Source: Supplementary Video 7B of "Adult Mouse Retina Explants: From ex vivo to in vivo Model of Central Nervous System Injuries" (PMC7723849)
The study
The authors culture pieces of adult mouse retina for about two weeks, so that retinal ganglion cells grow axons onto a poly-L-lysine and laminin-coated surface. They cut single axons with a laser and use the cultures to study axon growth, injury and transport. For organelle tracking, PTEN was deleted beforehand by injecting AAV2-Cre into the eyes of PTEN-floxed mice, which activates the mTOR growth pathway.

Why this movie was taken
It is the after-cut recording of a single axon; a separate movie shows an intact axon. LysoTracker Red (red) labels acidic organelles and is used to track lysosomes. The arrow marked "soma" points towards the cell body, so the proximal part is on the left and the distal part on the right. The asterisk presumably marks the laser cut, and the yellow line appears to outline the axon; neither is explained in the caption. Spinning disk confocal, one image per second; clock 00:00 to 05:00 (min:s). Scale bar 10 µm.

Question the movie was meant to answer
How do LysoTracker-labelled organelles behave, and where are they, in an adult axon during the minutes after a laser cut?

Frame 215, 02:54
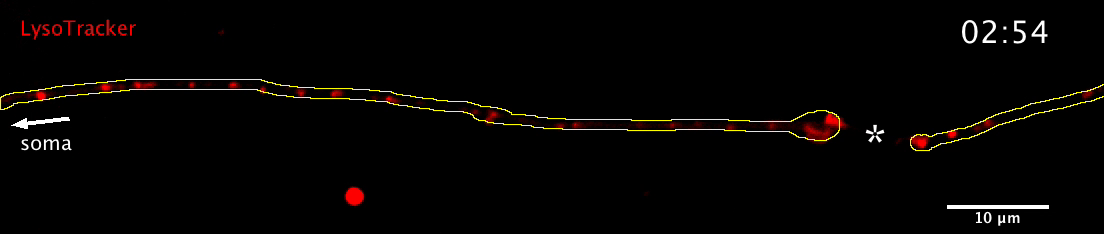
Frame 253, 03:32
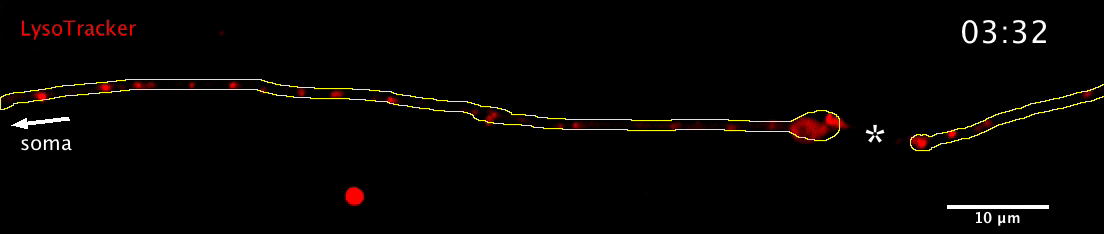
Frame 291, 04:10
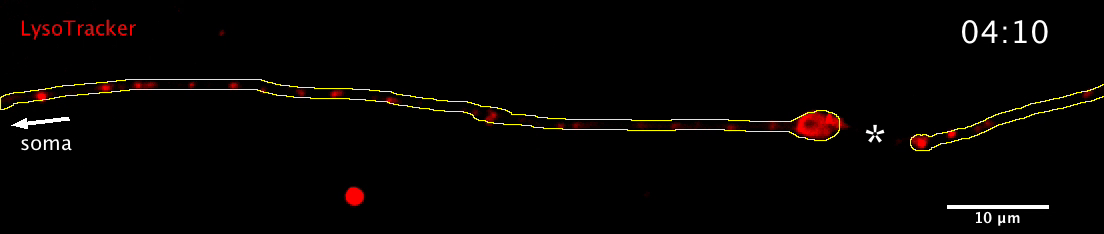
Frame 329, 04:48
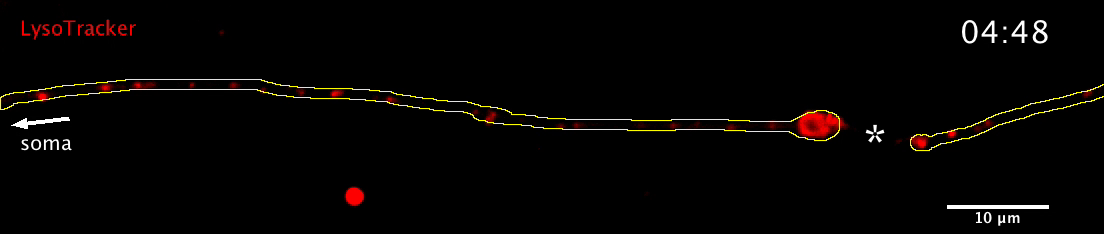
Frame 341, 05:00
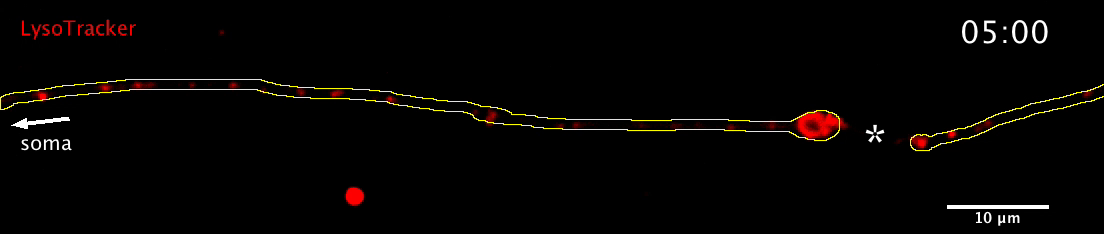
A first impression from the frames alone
A large LysoTracker-positive mass, later a ring, appears late in the stump without visible delivery. Frames: for about 2 min 40 s the bulb holds only the tip cluster and a faint haze. Labelled material then appears from about 02:46 and becomes a mottled mass by 03:32 and a thick ring about 3 µm across by 04:00-05:00. No organelle is seen arriving along the shaft, and most shaft and distal organelles stay steady or dim, so a global focus or exposure change does not explain it. Established: LysoTracker accumulates in acidified compartments, and injured cells can internalise membrane during repair. Inference: internalised or fragmented membrane may be acidifying locally, many sub-resolution acidic vesicles may be pooling, or a swelling may be carrying existing material into the optical section. The delay suggests a distinct second phase after transport stops.

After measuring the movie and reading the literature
Acid-dye body fills a cut axon's stump late
In the one axon filmed, about 2 min 45 s into the post-cut recording, a mobile, acid-dye-labelled body 2-3 µm across swings into view at the stump's end and becomes a ring with a dimmer centre, most probably a forming retraction bulb, though this was not tested directly.

What is untested comes first. This is one event in the only post-cut LysoTracker axon available (1 of 1). No z-stack, membrane or volume marker, dextran or bafilomycin test exists for it, so the mechanism is inference.

When an axon is cut, its proximal end must seal, and in central neurons it usually rounds up into a retraction bulb. For about 2 min 45 s this stump holds a bright terminal cluster and faint haze. A labelled arc then appears at and below the lower edge of the drawn outline, joined to the stump at both ends, and folds in within seconds. Signal rises in two steps, at 166-174 s and 205-214 s, and reaches 122k units against a baseline scatter of about 2k. The body moves quickly during entry and later calms. It ends 2-3 µm across, with a bright rim and a centre about half as bright. Bead, puncta and distal stump show no matching step. The observation is real and local.

Gradual acidification in place should brighten smoothly; this object swings into view already shaped. The standard-cut DIC movie shows a pale-centred swelling of similar size, by eye, behind the cut within one to three minutes. A retraction bulb with acidic contents settling into the confocal section fits place, time, movement and shape.

Several measurements speak against a pure depth explanation or weaken it. The signal keeps rising from 77k to 122k after the body settles. The bulb is about 50-100 times brighter per column than the haze, more than thickness should give, though clipping inflates this. Only 1 of 3 other cut movies shows a proximal bulb. My tests for streaming vesicles failed their positive control, and neck transients were larger than in the intact axon. Visible shaft loss could supply at most about half the gain. So the bulb is probably enriched in acidic material, of open origin.

The paper reports retraction bulbs (Figure 4) and lysosome arrest (Figure 5), but analyses a region about 15 µm from the cut; the text and figures I read do not mention dye in the bulb. The nearest work I opened shows cortical axons refilling the sealed tip, forming motile bulbs and collecting rab11 over hours. Cryo-EM finds vesicles in bulbs at 15 minutes, and autophagic vesicles stall near lesions, though with fewer autophagolysosomes. What remains new is acid-dye label in one adult retinal stump within minutes: a new case of a known kind. Fast z-stacks with a membrane marker, LAMP1, external dextran and bafilomycin would decide.

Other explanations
1. Local formation of new acidic compartment from internalised or fragmented membrane (first reader's main idea), about 17%. For: large gain with no visible arrival; continued rise after settling; wound repair triggers endocytosis in other cells (abstracts). Against: enters already shaped from the edge of the outline, in steps, with fast movement. Untested: no acidification or endocytosis marker.
2. Small dim vesicles or cytosolic label streaming down the shaft as the main source, about 17%. For: continuous haze in the neck; left-shaft signal falls 69% from 14-20 s to the end versus 34% distally; larger neck transients than in the intact axon (confounded). Against: the fall is gradual and does not accelerate at 166 or 205 s; visible loss after 160 s is about 60k (left shaft 32k, middle shaft 18k, neck 12k), about half of the 122k gain, and photobleaching must account for part. Supply from outside the field is unmeasured.
3. One swollen acidic vacuole with labelled rim, or a membrane bleb, about 7%. For: ring with dimmer centre. Against: centre keeps about half the rim signal; early texture is mottled.
4. Foreign process or debris docking on the stump, about 3%. For: first seen beside the outline. Against: nothing is seen approaching in the high-gain frames viewed, and the arc joins the stump at both ends.
5. Global focus, gain or display artefact, about 1%: bead, puncta and distal stump do not step.

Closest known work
Nearest opened: PMC5779230 (passages), laser axotomy of cortical neurons. Same: material clears near the cut, returns to the sealed tip and builds a usually motile retraction bulb; fluorescent rab11 accumulates there, sometimes about 30 min before the cytosol. Differs: GFP and rab11, 1-3 h, cultured cortical neurons, no acidic dye. Left as new: acid-dye label in the stump of an adult retinal axon within minutes, in one axon.
PMC12795760 (passages), cryo-EM of cut axons. Same: sealed retraction bulb with vesicles by 15 min. Differs: fixed snapshots, no acidity, drug-treated.
PMC11134632 (passages). Same: stationary autophagic vesicles increase near the lesion directly after axotomy. Differs: LC3, shaft not bulb; it reports fewer autophagolysosomes, which speaks against simple build-up of acidic organelles.
PMC3776555 and PMC4814109 (abstracts only): wounding triggers lysosome exocytosis then endocytosis. Differs: non-axonal cells.
PMC7723849 is the source (opened). Older Aplysia vesicle-trap work is a memory lead only; a search did not return it.

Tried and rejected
- Global focus or gain change: rejected, no step in bead, puncta or distal stump.
- Haze brightened by a thicker bulb alone: ratio looks too large, but clipping prevents firm rejection.
- Transfer from the visible shaft as sole source: no step in shaft loss and about half the needed signal; not fully excluded.
- Directional cross-correlation and transient tests for streaming vesicles: uninformative, failed the positive control.
- Automated DIC bulb width: failed, comparison by eye.
- Object-size comparison with intact Video 7A: uninformative, since the bead and merged axon pieces reach 441 px there at a different threshold; absence there is judged by eye.
- Same event with MitoTracker: no such body in Video 6B; signal at its tip varies with the background.

